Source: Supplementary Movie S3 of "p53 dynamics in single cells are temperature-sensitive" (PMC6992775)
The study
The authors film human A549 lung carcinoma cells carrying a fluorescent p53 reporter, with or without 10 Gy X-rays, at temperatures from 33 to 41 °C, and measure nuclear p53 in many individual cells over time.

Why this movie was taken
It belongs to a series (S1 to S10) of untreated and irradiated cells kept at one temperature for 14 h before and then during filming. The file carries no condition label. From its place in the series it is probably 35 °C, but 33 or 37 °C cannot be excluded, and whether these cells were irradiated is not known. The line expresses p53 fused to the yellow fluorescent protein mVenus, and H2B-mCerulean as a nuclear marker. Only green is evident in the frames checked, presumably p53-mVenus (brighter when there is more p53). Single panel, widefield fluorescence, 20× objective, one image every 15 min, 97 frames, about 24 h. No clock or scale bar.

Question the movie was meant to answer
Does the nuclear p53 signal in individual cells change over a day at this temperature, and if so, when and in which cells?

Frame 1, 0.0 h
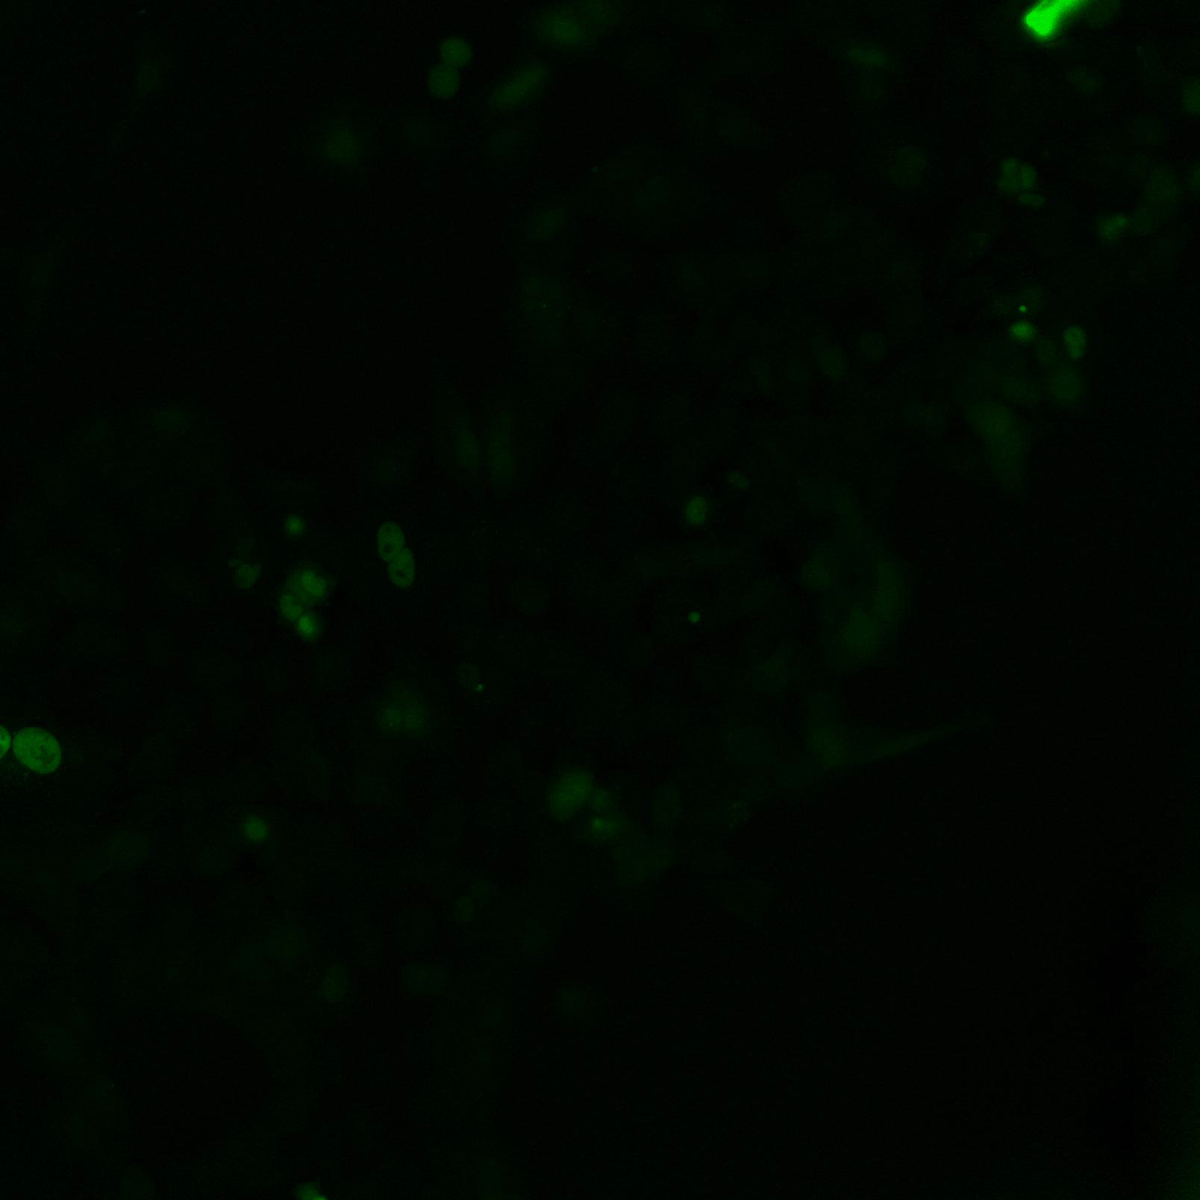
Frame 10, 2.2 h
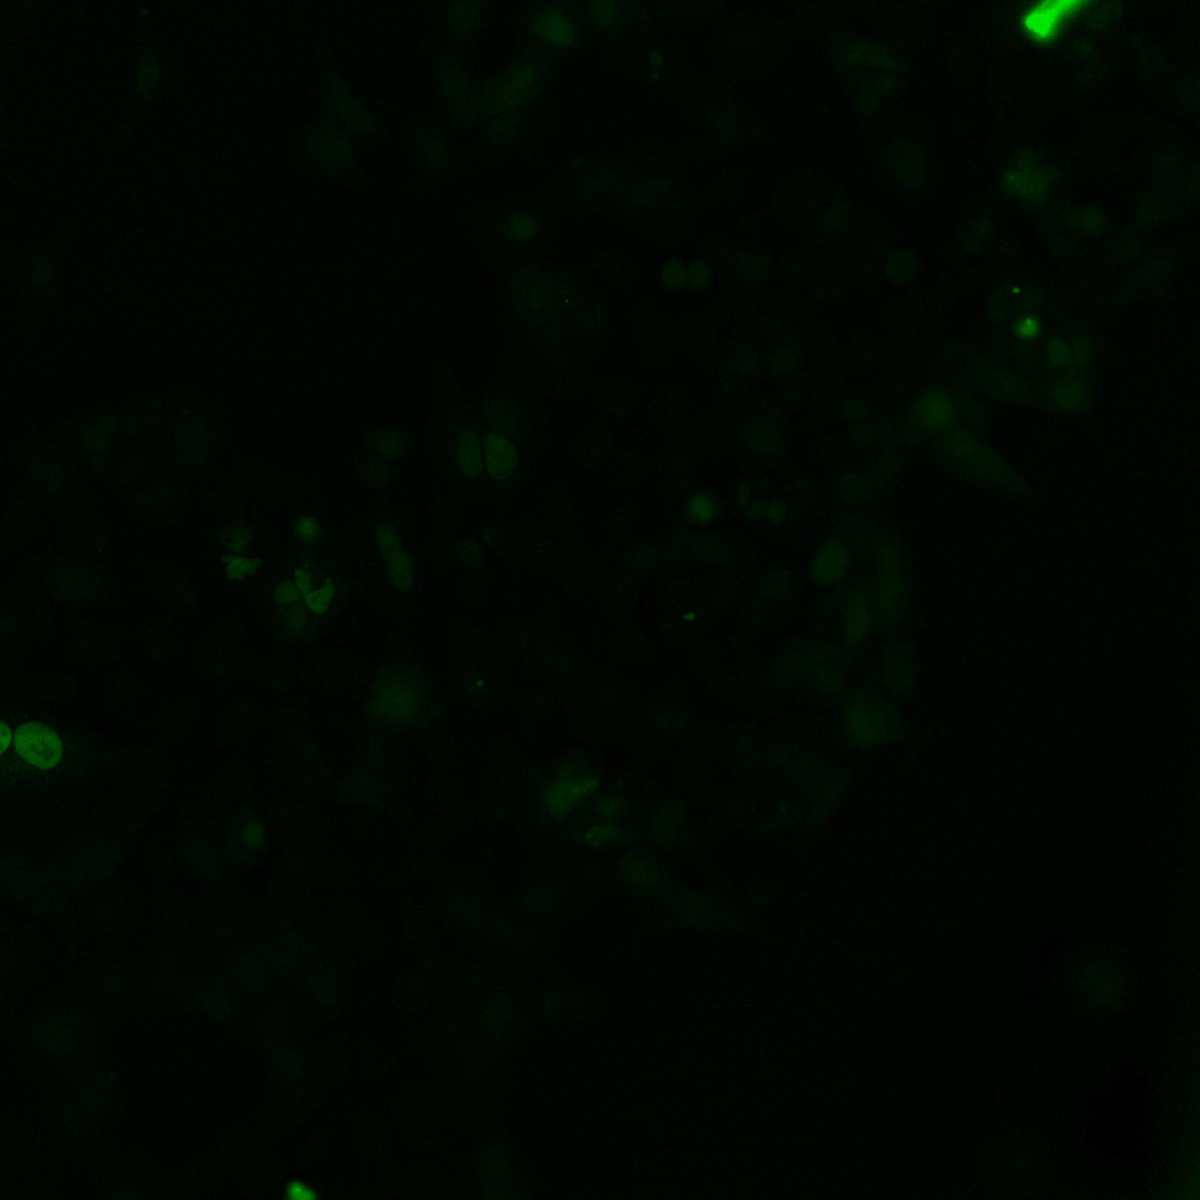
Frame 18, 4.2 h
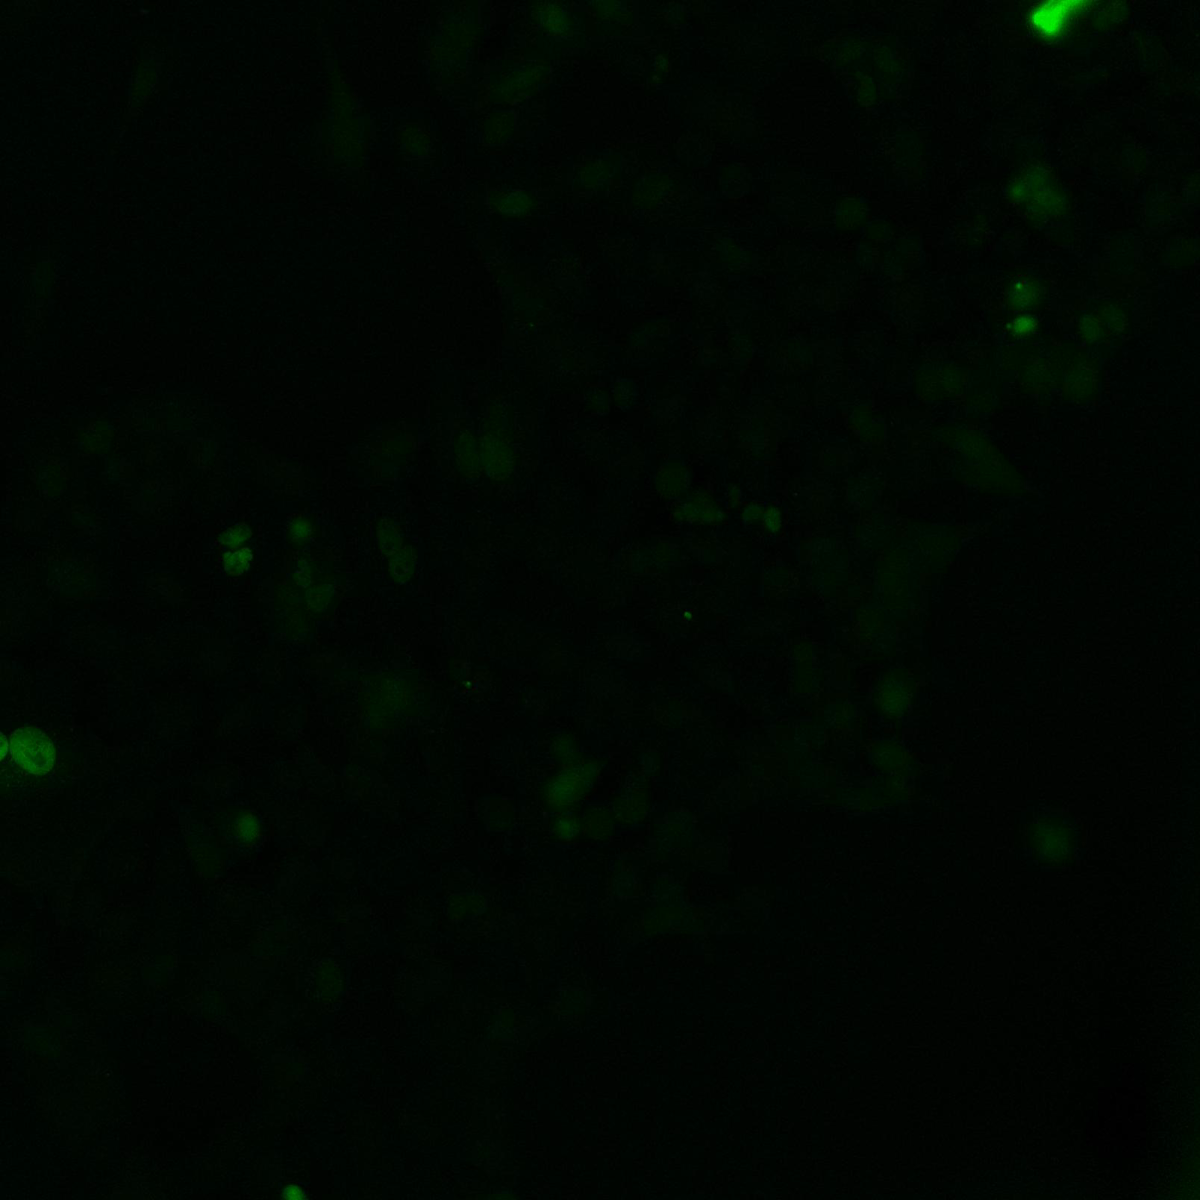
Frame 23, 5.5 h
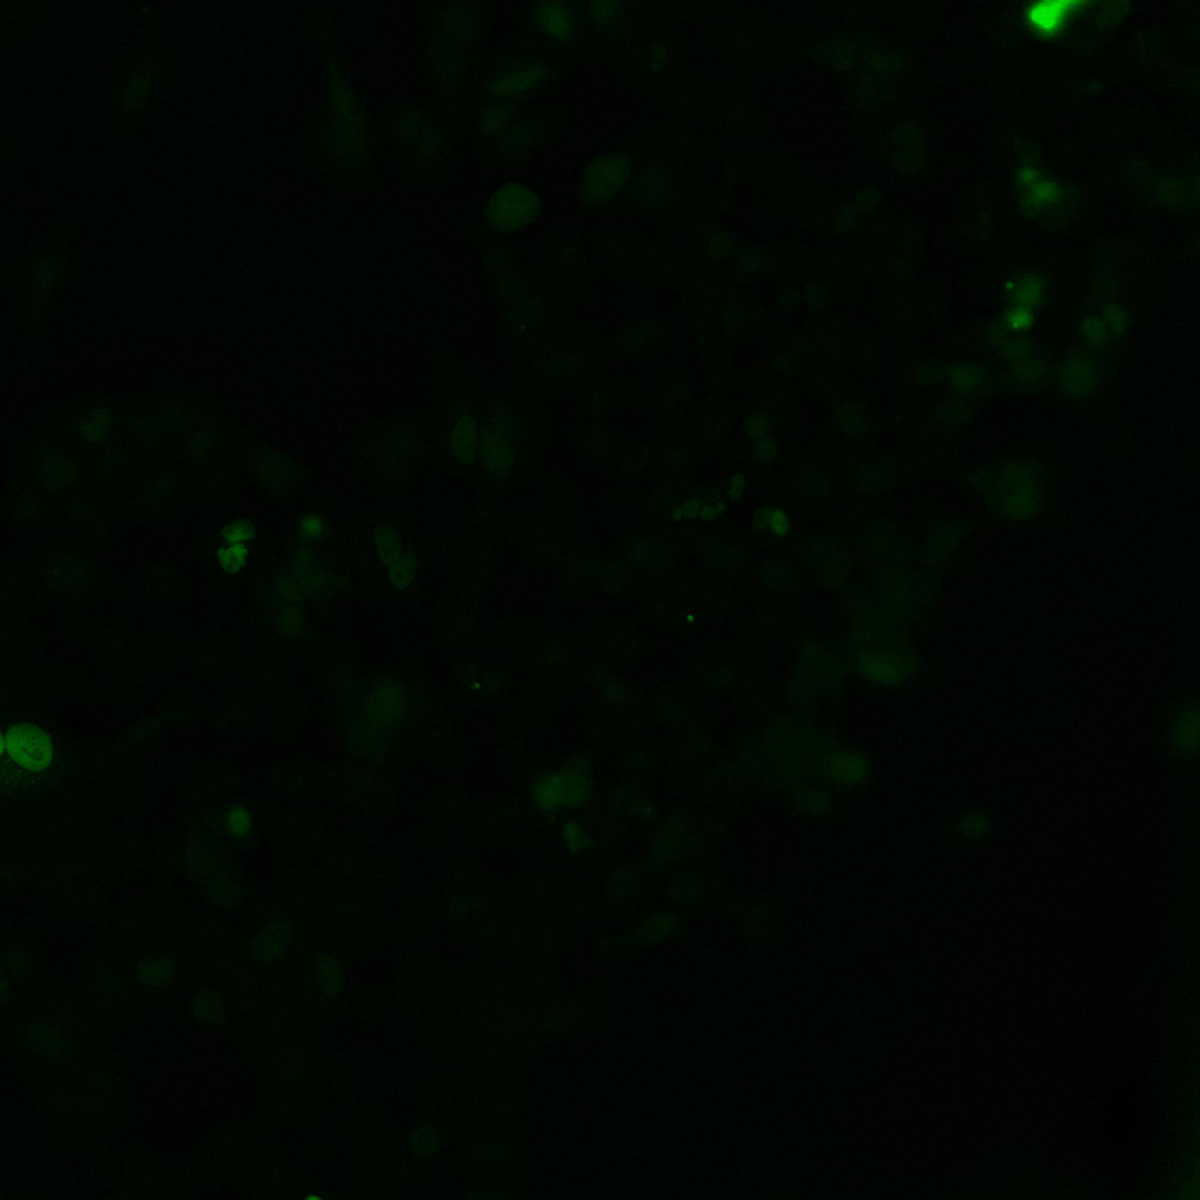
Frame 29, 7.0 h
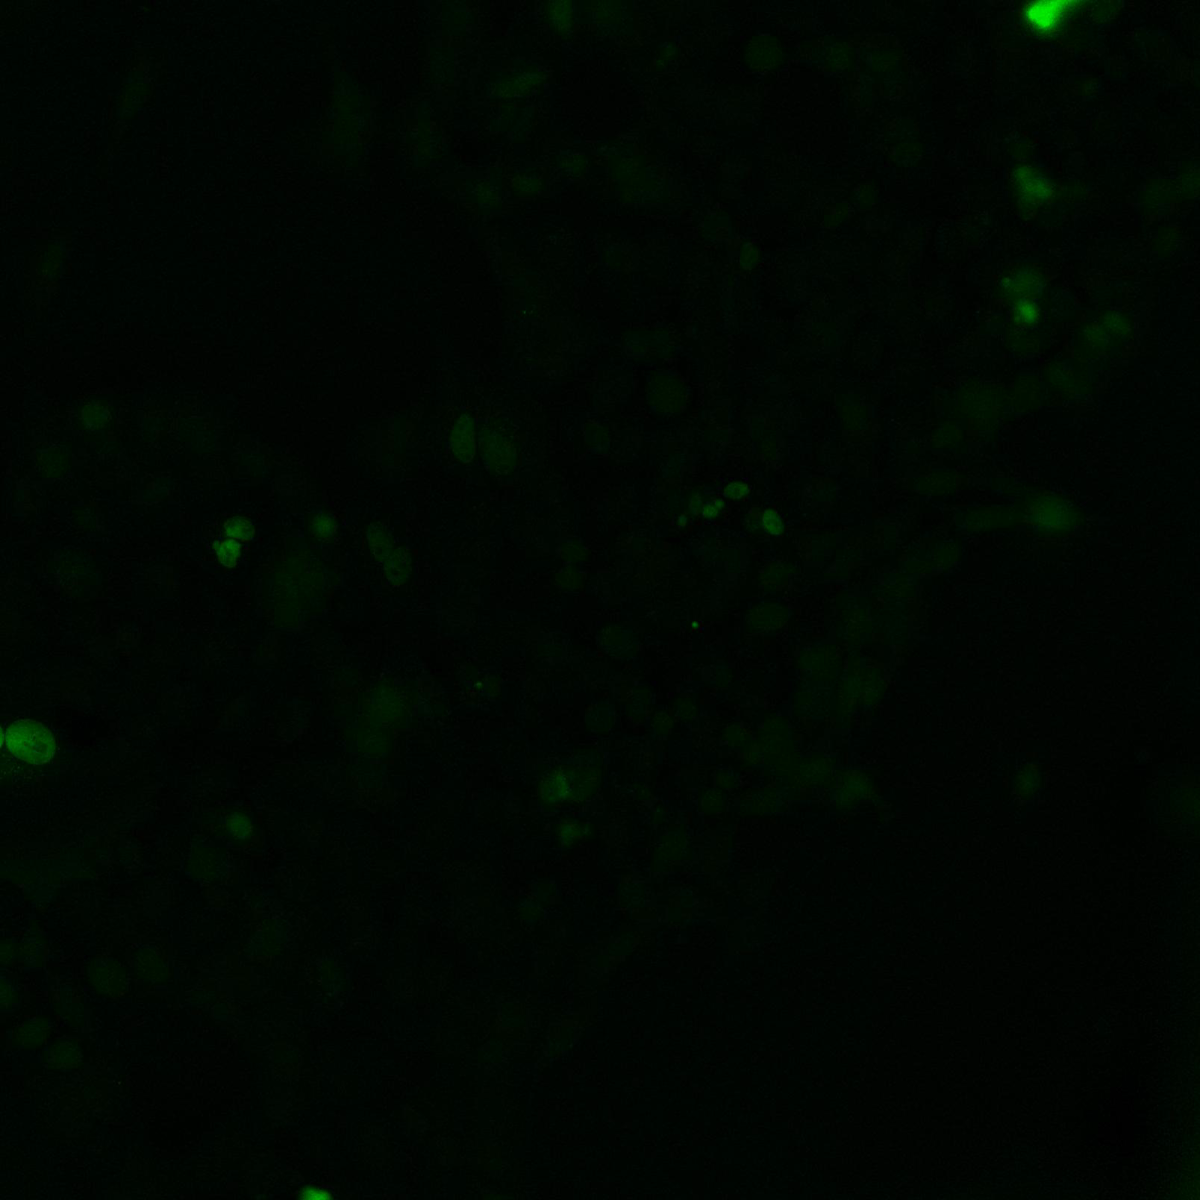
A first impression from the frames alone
Prolonged rounding, failed division, then a delayed p53-reporter surge in the fragmented nucleus. Frames: this cell is already round at 0 h, re-spreads only between about 3 and 4 h without visible daughters, and then shows a row of small nuclear bodies. Strong brightening follows only after about 8 h, with total signal more than doubling by 11.5 h. Ordinary divisions here spend about half an hour to an hour rounded. Established: overlong mitosis can stabilise p53 after exit through the 53BP1-USP28 mitotic timer, and micronuclei and extra centrosomes can also activate p53. Inference: the order fits mitotic slippage followed by p53 accumulation and death, linking a spontaneous mitotic error to the rare strong signals here. Autofluorescence or loss of proteasome activity during dying are alternatives.

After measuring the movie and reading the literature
Odd division, many small nuclei, later p53 surge
In one cell, round when filming began, a row of small nucleus-like bodies appeared instead of two normal daughters, and hours later some of these bodies, but not all, filled with the p53 reporter; the film cannot show that the cell was stuck in division or that this caused the surge.

The tests that would settle this cannot be run: the file has no histone signal, no death reporter and no reporter-free control, and there is only one such cell. What follows is therefore a description with a cautious reading.

The cell is round when the movie opens, enlarges at 3.0 h, is two-lobed at 3.25 h and by 4 h is flat with four or five small bodies. Five of five ordinary divisions viewed in the same field form a disc for one or two frames and give two daughters. The reporter total then rises 3.3-5.0-fold by 11.5 h, a lower limit because of clipping.

Three details need correction. The rise starts near 6 h, although the total doubles only at about 8 h. It is selective: one tracked body reaches 188 above background at 10 h, while a left body peaks at 39 and falls again. And an undivided cell is not established: at about 20 h the bright bodies become one disc while the left body stays some 50 pixels away.

Was the cell in mitosis for three hours? In four ordinary mitotic cells the reporter forms a disc of half-radius 17-19 px. The target has a nucleus-sized core (11-13 px) in each of frames 1-11 and reaches disc size only at frame 13. Three of three S5 cells go from core to disc before dividing, two by measurement and one by eye. Two other round objects here last ten hours or more. Being round is thus weak evidence of mitosis, and a brief abnormal division fits better than long arrest. Against this, the signal rises slightly before it spreads, some profiles are noisy, and a small or defocused mitotic cell would look similar.

The link from division error to surge is untested. One S1 nucleus rises from 32 to about 203 with no rounding after filming began; a similar S5 nucleus and the target's neighbour have unclear histories and are not counted. The whole sequence was not found in S1, S5 or S7, though the search was incomplete.

In the parts read, the paper does not describe this cell. It plots medians and quartiles and interpolates over divisions. The nearest known result is uneven p21 and delayed 53BP1 foci in drug-induced multinucleate cells, after slow or fast exit; mitotic-timer activation of p53 is also known. What is left is a single undrugged example with p53 itself, probably ordinary. Uneven p53 between sibling bodies is its most interesting feature, but a shared cytoplasm is unproven.

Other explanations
1. Mitosis of at least 2.75 h, slippage, then mitotic-timer p53 activation (~22%). For: round from frame 1, multinucleate exit, rise within hours. Against: 11 of the first 11 frames lack the ordinary disc size; two core-and-halo round objects persist 10 h or more, (311,530) and (1022,331), the second then re-spreading without a visible mitotic disc.
2. Apoptotic fragmentation with loss of p53 turnover (~15%). For: small smooth bright bodies, final rounding. Against: bodies stay dim for ~2 h after appearing; the bright ones persist ~10 h before rounding.
3. A p53 surge unrelated to the division (~10%). For: one S1 nucleus goes from 32 to ~203 with no rounding in frames 1-20, each viewed. Limits: its history before frame 1 is unknown. The S5 two-lobed nucleus was viewed only every second frame around its onset, so a short failed division there is not excluded and I no longer count it. The target's neighbour (48-71 above background, falling to ~14) appears as a faint pair at frames 5-7 of unknown origin, so it is not a clean control either.
4. Autofluorescence or debris (~3%). Against: smooth rise confined to nucleus-like bodies; not excluded by a reporter-free control.

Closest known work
Nearest, PMC8035210 (opened by keyword passages): RPE1 cells after a CENP-E inhibitor. Multinucleation after slow slippage OR rapid exit is followed by 53BP1 foci about 2-11 h after exit and by uneven p21 across compartments (3 cells). Same: multinucleate exit, delay of hours, unequal compartments. Differs: drug-induced, 53BP1 and p21. Left as new: one undrugged A549 example with p53-mVenus itself.
PMC11821534 (opened by passages): mitosis beyond 60-90 min stabilises p53 in the next G1 through MDM2 loss. Differs: true mitotic duration known.
PMC4946878 (opened by passages): 53BP1-USP28 link prolonged mitosis (~100 against ~30 min) to p53/p21 arrest.
PMC3218058 (abstract only): model of spontaneous p53 pulses in unstressed cells.
PMC9560164 (abstract only): tracking links p53 silencing to death, fusion and multipolar division.

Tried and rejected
Automatic census of round objects (the earlier run, a check, returned nothing): many interphase nuclei pass, so it gave candidates only, not mitotic durations. Surge census: candidates only; its file pattern also listed two folders (other3, other7) that I had not opened, and those lines are not used. S5 candidate near (950,360): already multi-lobed at frame 1, varies in brightness without rounding, so no repeat. S7 candidate (990,850): already bright when the montage starts, so its onset was not seen. S5 surge and the target's neighbour: dropped as clean controls (see rivals). Wrong coordinates for a comparison mitosis (third row) were corrected in a check. p53 after the five ordinary divisions was not measured for hours afterwards, so I have no matched rate of surges.

